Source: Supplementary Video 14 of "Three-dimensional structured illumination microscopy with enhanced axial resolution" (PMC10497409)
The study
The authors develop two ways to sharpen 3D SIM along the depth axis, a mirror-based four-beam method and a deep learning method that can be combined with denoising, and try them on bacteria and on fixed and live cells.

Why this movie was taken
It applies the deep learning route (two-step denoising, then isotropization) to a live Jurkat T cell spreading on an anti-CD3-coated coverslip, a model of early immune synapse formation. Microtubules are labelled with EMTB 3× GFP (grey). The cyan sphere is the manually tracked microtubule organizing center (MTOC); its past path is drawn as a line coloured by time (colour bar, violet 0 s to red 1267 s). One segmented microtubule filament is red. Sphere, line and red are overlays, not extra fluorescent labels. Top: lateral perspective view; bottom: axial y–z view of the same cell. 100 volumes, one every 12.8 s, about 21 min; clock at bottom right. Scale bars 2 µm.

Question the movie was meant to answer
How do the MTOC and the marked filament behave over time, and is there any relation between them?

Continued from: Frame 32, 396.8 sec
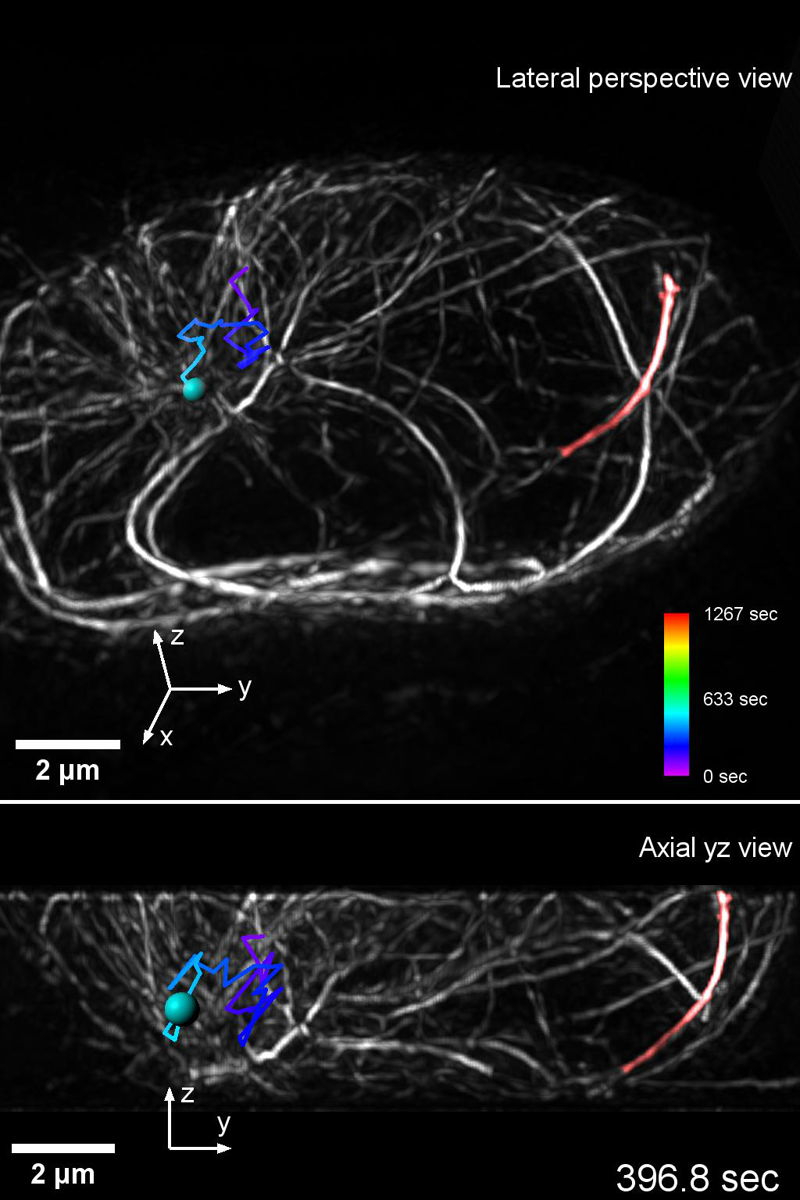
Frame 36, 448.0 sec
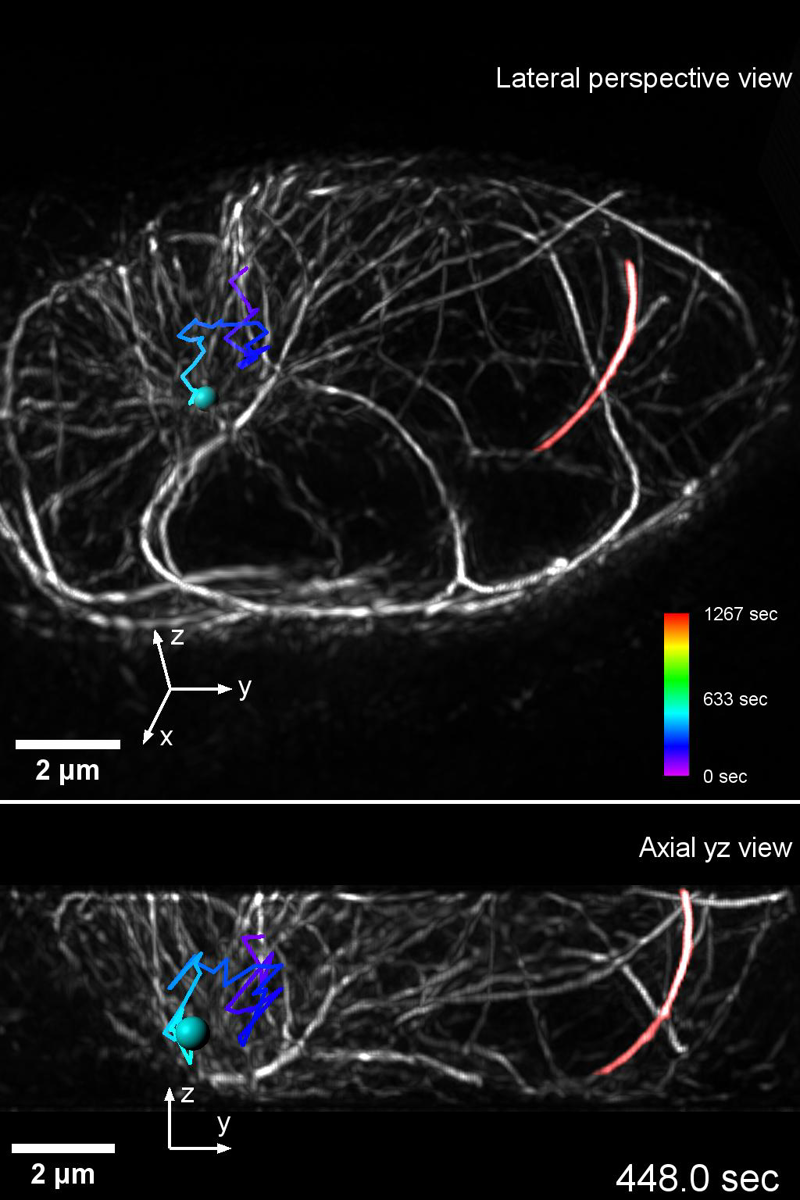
The network now draws inward from both flanks while the MTOC keeps bobbing. The loop around the presumed nucleus shifts about 0.3 µm toward the cell's middle, the marked filament and the bundle it crosses move 0.5–0.7 µm the opposite way, and the basal junction barely moves. Contraction or inward cortical flow fits this convergence better than whole-cell drift.

The MTOC descends in two steps with a pause. By 435.2 s it is about 1.1 µm lower, its deepest position yet, just above the basal bundles. It then rebounds by more than half, so reaching this depth is still not stable docking.

The filament translates steadily, its lower tip lengthening briefly around 422 s. Its height barely changes during the MTOC's drop and rebound, so the inward motion looks shared but the vertical motion independent.

The hooked basal bundle end shrinks to a bright knot as the strand behind it fades, probably through depolymerization or rebundling. A straight bundle also becomes prominent at the top of the imaged far flank, perhaps by settling into the volume.

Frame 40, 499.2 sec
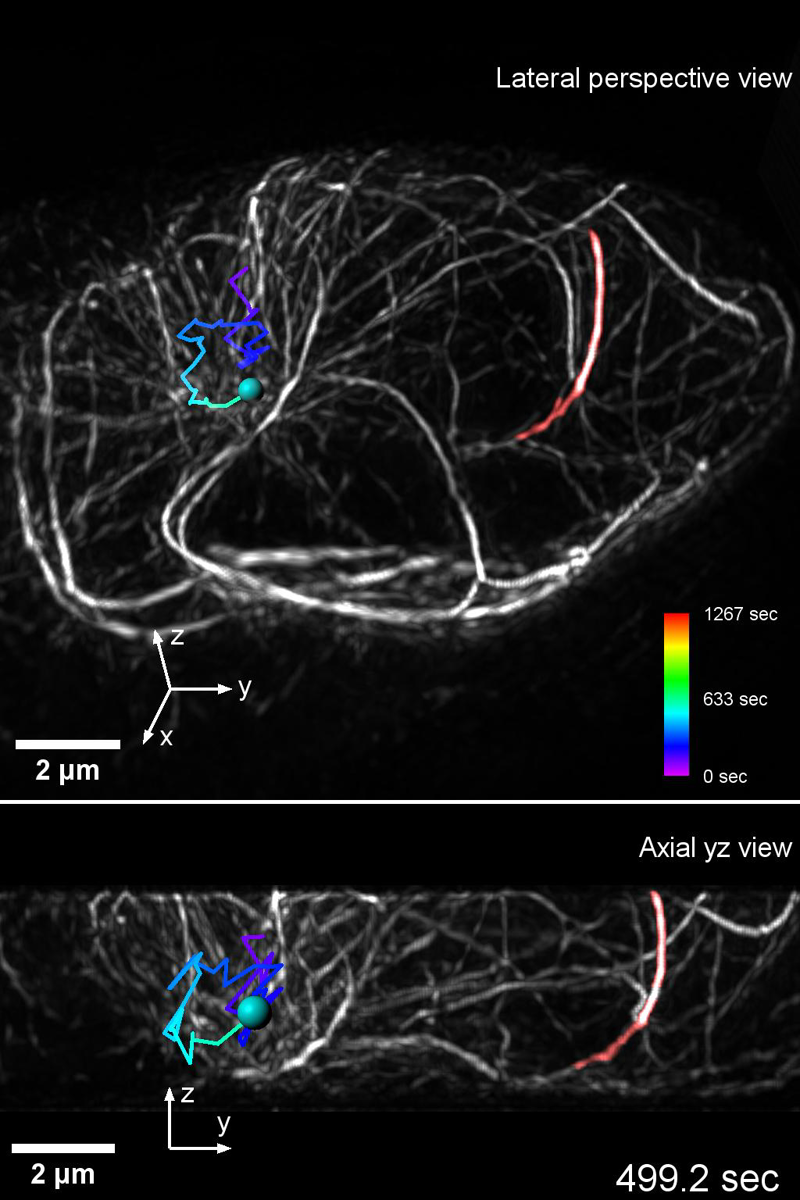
The MTOC reverses sideways, travelling about 1.2 µm back toward the marked filament while the network's inward convergence continues. It stays low and nearly still until about 473.6 s. It then shifts slowly inward before a step that carries it 0.7 µm sideways and 0.5 µm upward by 499.2 s, undoing its earlier excursion. The nuclear loop and basal junction move the same way by only about 0.4 µm, so shared drift explains part of this. Release from lateral dynein pulling, with elastic recoil, probably supplies the rest.

The marked filament continues inward by about 0.5 µm from the opposite side, mostly before the MTOC's large step. Different timing again favours overall contraction over direct coupling.

The flank bundle it crossed loses its lower segment, fading from 460.8 s, probably through severing or depolymerization. Its remaining end meets the marked filament, perhaps by bundling. The filament's lower part now looks jagged and forked, so neighbouring strands make its true tip uncertain. The basal knot opens into a small loop, consistent with a coiled or buckled bundle end.

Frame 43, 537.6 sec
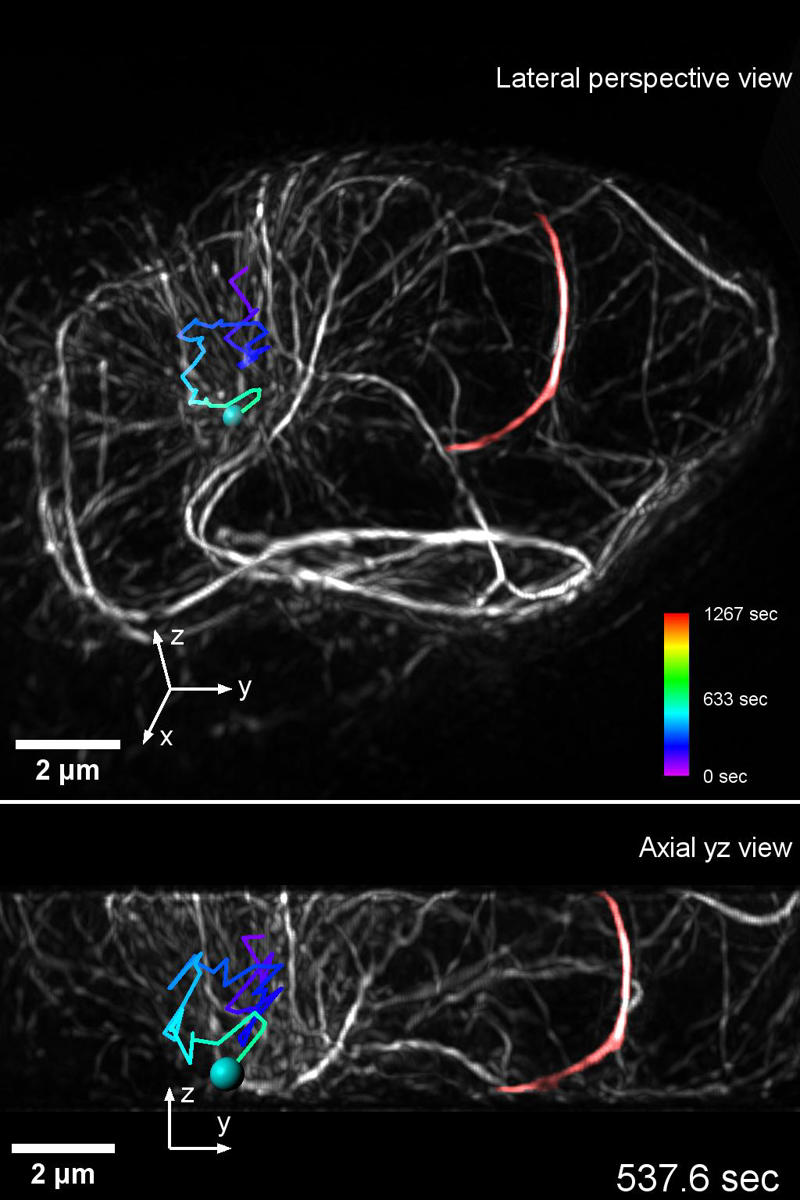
The MTOC makes its deepest descent so far, while the microtubule network keeps closing in from both flanks. It sinks gradually by about 0.3 µm until 524.8 s, then drops nearly 0.9 µm and moves 0.7 µm away from the marked filament in one interval. This brings it level with the lowest bundles, near the presumed contact. Sudden dynein engagement could explain the step, but past rebounds make docking premature.

The marked filament's upper end moves about 1 µm inward, opposite to the MTOC's final step. Its strand merges visually with a neighbour by 524.8 s, suggesting bundling or crossing. The marked tip advances, withdraws, then advances again, but a faint strand continues beyond it during the withdrawal. Some of the growth–shrinkage I described earlier may therefore be segmentation changes. The opposite motions again argue against rigid coupling.

The basal bundles form a nearly continuous loop where the knot was, while the far-flank bundle beyond it thins. Sliding and rebundling under inward contraction would fit.

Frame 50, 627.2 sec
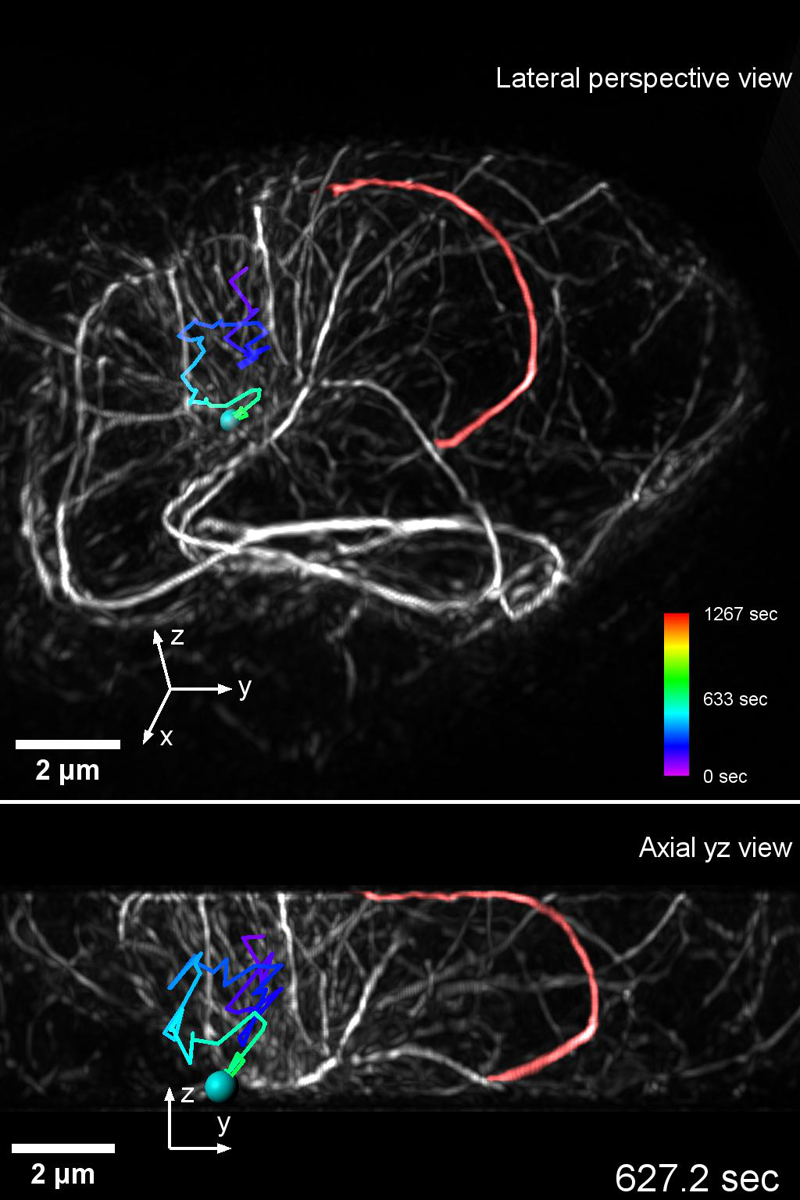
The marked filament joins end to end with a second strand that arches over from the MTOC's side, so together they span the dark interior, probably the nucleus. Until 601.6 s the two are separate: the second strand bends along the ceiling of the imaged volume toward the far flank, and from 576.0 s the filament's upper part bends over to meet it. By 614.4 s no gap remains. The marked length gains nearly 3 µm in that one interval, and the visible arm spans over 4 µm. Overlap and bundling explain so sudden a gain best; growth at about 0.2 µm/s is possible, but it would have to follow the other strand's course. In the study's Supplementary Video 13 the authors mark the same joining over the nucleus. The second strand's link to the MTOC itself is not resolved.

The filament body moves about 0.5 µm inward while its lower tip stays near the arching bundle, perhaps crosslinked there. A faint strand separates alongside it, suggesting unbundling. The basal loop's far end also retracts about 0.5 µm and coils.

The MTOC rises about 0.4 µm by 576.0 s, then falls to its lowest position yet by 614.4 s and holds. That drop falls in the same interval as the joining, but one coincidence does not show coupling.

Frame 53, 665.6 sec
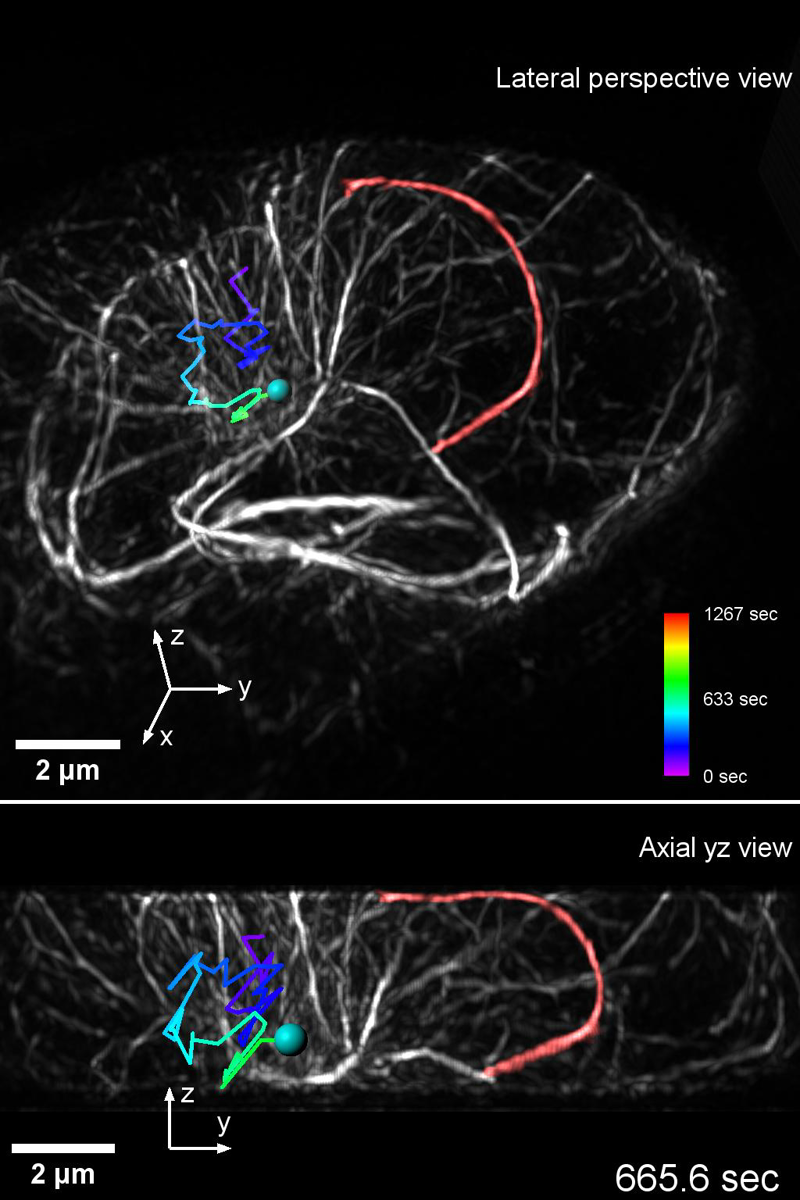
The MTOC fails to dock: after holding its deepest position until 640 s, it springs about 0.9 µm up and 0.8 µm toward the marked filament in one interval. It then slides another 0.6 µm the same way at constant height. Loss of dynein grip with elastic recoil could explain the jump. The central bundle junction also shifts inward, but only by about 0.4 µm, so network drift alone is not enough.

The marked filament barely responds, even though its upper arm is still joined to the strand from the MTOC's side. Its body moves no more than about 0.1 µm during the jump, its lower tip stays by the arching bundle, and its upper arm withdraws about 0.3 µm, mostly beforehand. Either the joint and the strand are slack, or that strand is not anchored at the MTOC; in any case the new connection does not pass on this movement.

The basal loop opens: its upper bundle progressively fades back by more than 1 µm, leaving a short free end beyond a sharp kink. Depolymerization, severing or unbundling could explain this. Meanwhile the bundle loop on the MTOC's side moves further inward, consistent with continuing contraction.

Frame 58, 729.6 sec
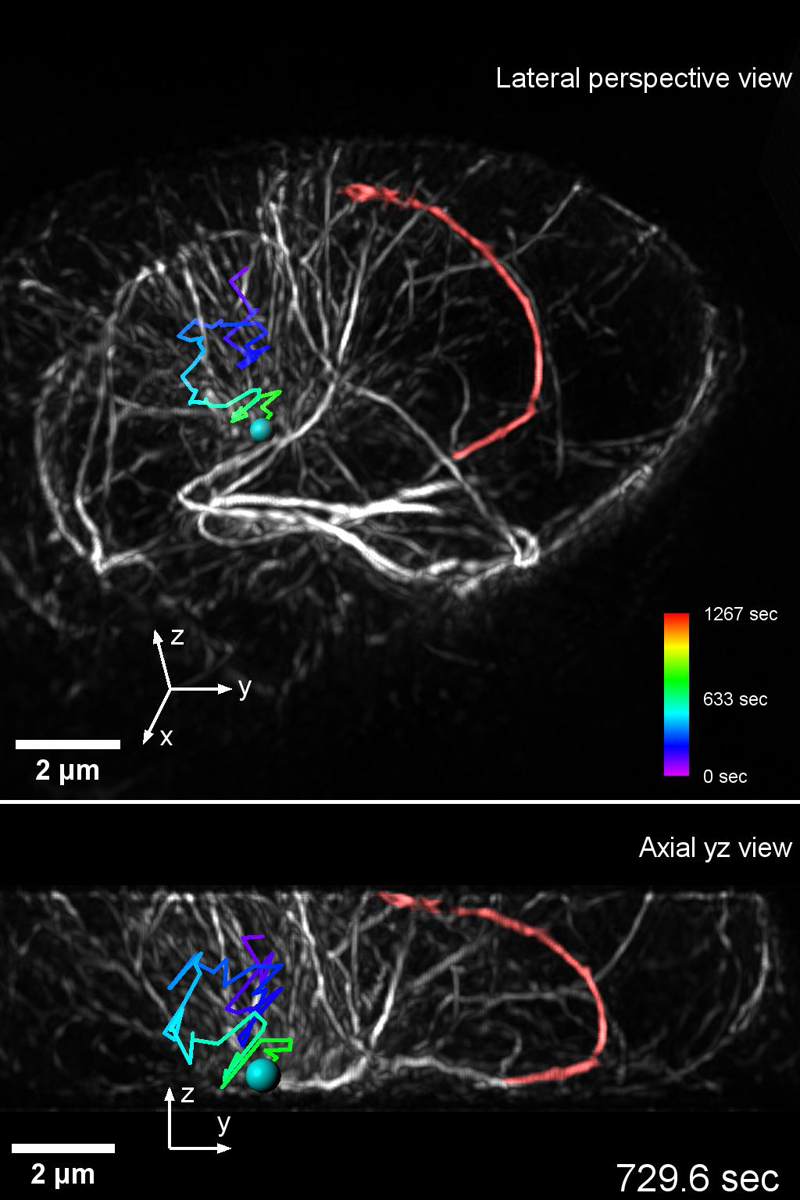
The MTOC sinks again toward the presumed contact, this time in small steps. It loses about 0.7 µm of height and drifts 0.5 µm away from the marked filament, ending just above its deepest level. Gradual settling or sustained dynein pulling fits better than a sudden engagement, but earlier rebounds mean it cannot yet be called docked.

The marked filament now descends too: its lower bend drops about 0.6 µm, its shoulder flattens mainly after 704 s, and its lower segment lies almost along the base. The arching bundle it meets also lowers, so shared flattening of the network explains this coincidence without direct coupling. The mark on the upper arm drops out around 691 s and returns while the strand itself stays visible, so the joined arch persists. By 729.6 s its joint with the strand from the MTOC's side looks thin and frayed, perhaps beginning to part.

The arching bundle's free end curls into a small loop that tightens, consistent with compression, while the basal bundle's tip frays. By 729.6 s the link between the basal bundles and the bundle loop on the MTOC's side has largely faded, probably through severing, depolymerization or unbundling, which could weaken force transmission between them.

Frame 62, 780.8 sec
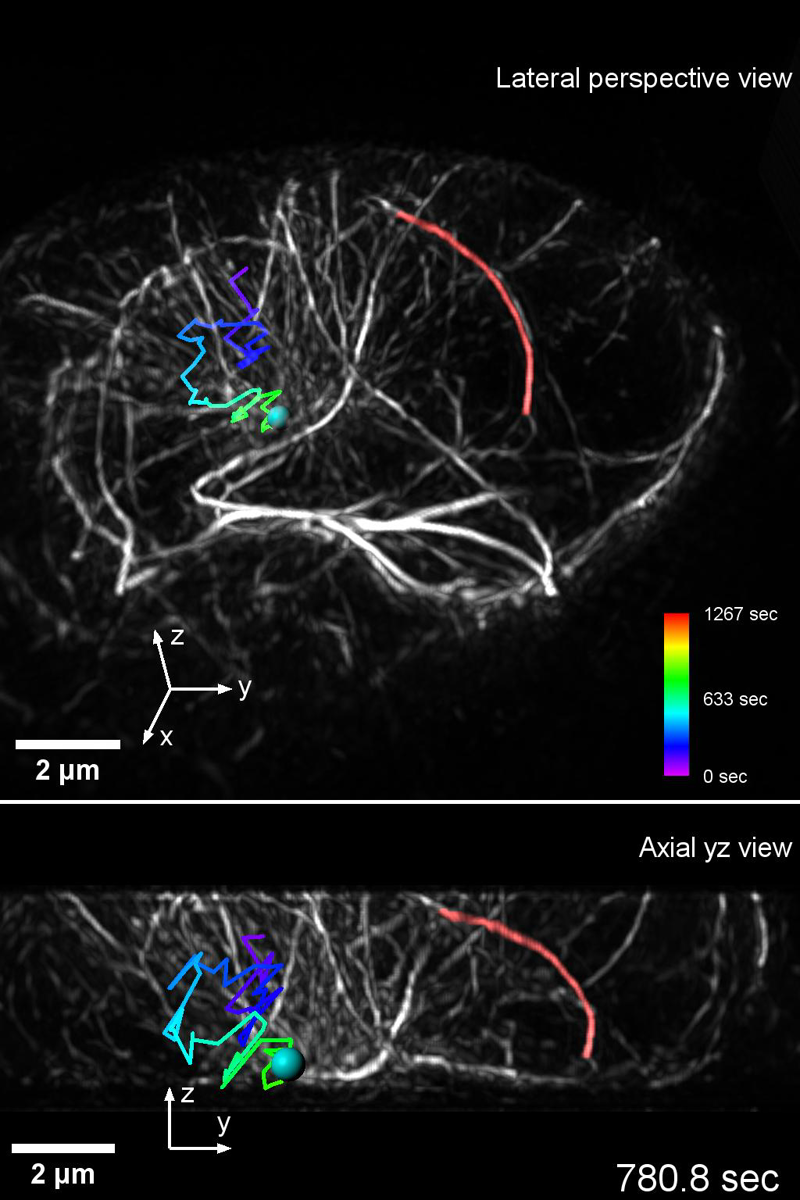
The marked filament loses most of its basal segment and loosens from its partners at both ends. The segment pales by 755.2 s, then the marked tip recedes about 2 µm in roughly 25 s, fast but plausible for microtubule shrinkage. A thin strand still hooks from the final tip back toward the arching bundle, so one member of a bundle may have depolymerized or unzipped while another stays. At the other end the arm draws back from the strand on the MTOC's side, leaving a short unmarked piece between them, so the arch over the presumed nucleus is coming apart.

The MTOC dips about 0.3 µm by 742.4 s, slightly below its previous deepest level, then stays low and rises about 0.4 µm in the last two intervals, after filament shortening began. Its 0.5 µm shift toward the filament nearly matches that of the junction, the bundle loop on the MTOC's side and the arching bundle's end, while the filament moves slightly the other way. Shared network transport therefore explains the approach better than direct coupling.

The basal bundles extend to meet the arching bundle's end by 755.2 s, closing the loop again, probably by sliding or rebundling. The faded link to the loop on the MTOC's side also returns by 780.8 s, so the mechanical uncoupling was temporary at most.

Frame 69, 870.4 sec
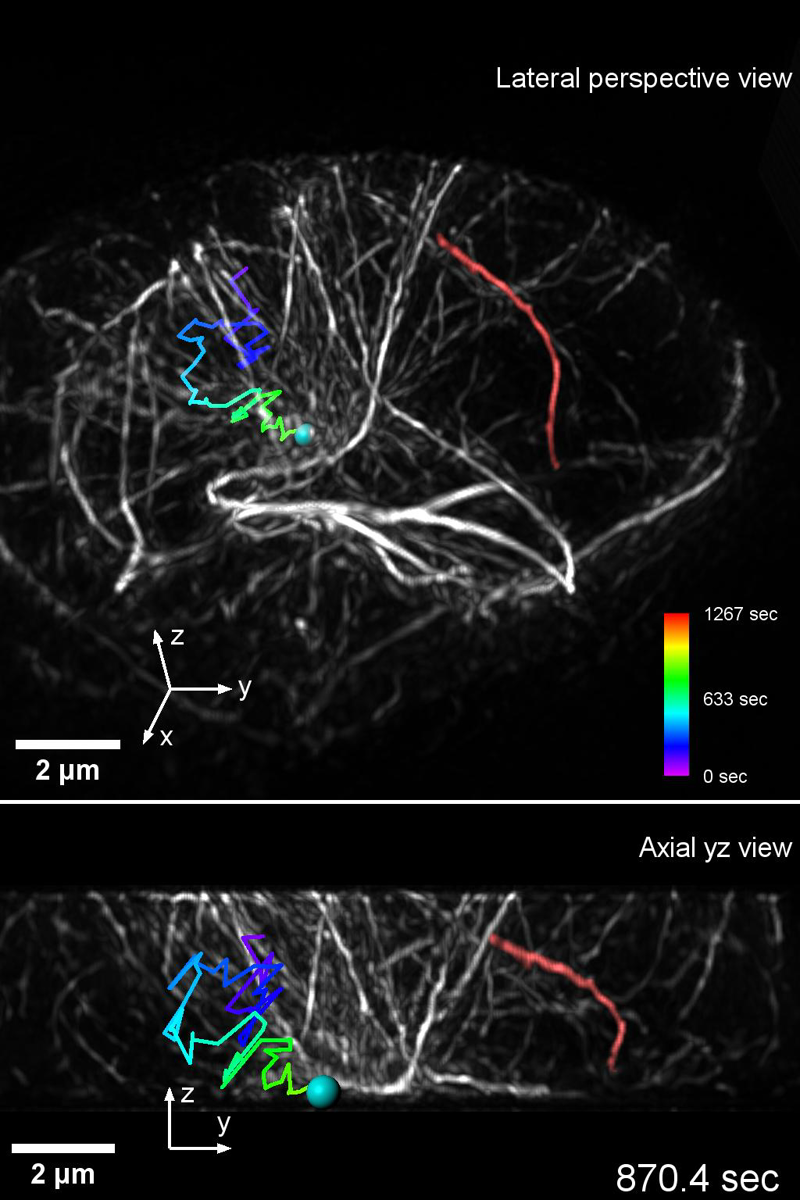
The MTOC now stays low for longer, which makes docking more credible than at any earlier point. It drops about 0.5 µm by 793.6 s, slightly passes its deepest level, and stays within about 0.1 µm of it until 832 s. A small rise by 844.8 s reverses at once, unlike the earlier large rebounds, so elastic recoil is probably weakening or dynein's hold becoming steadier.

After 819.2 s the network stops converging and moves toward the far flank. The basal bundles, junction and far cortical bundle shift about 0.3–0.4 µm, the MTOC about 0.7 µm, while the base of the bundle loop on the MTOC's side hardly moves. Asymmetric spreading or cortical flow could explain this. The microtubules rising from the junction become a long, straight bundle, suggesting bundling or tension.

The marked filament's body moves the same way by about 0.6 µm, keeping its y separation from the MTOC nearly constant, as shared transport predicts. Its upper end now lies apart from the strand it had joined. Its marked lower tip reaches outward by 832 s, draws back by 844.8 s and reaches down again by 857.6 s, as the marked upper end retreats about 1 µm. Strands run on past both ends at these times, so segmentation probably accounts for most of this, rather than sliding or growth.

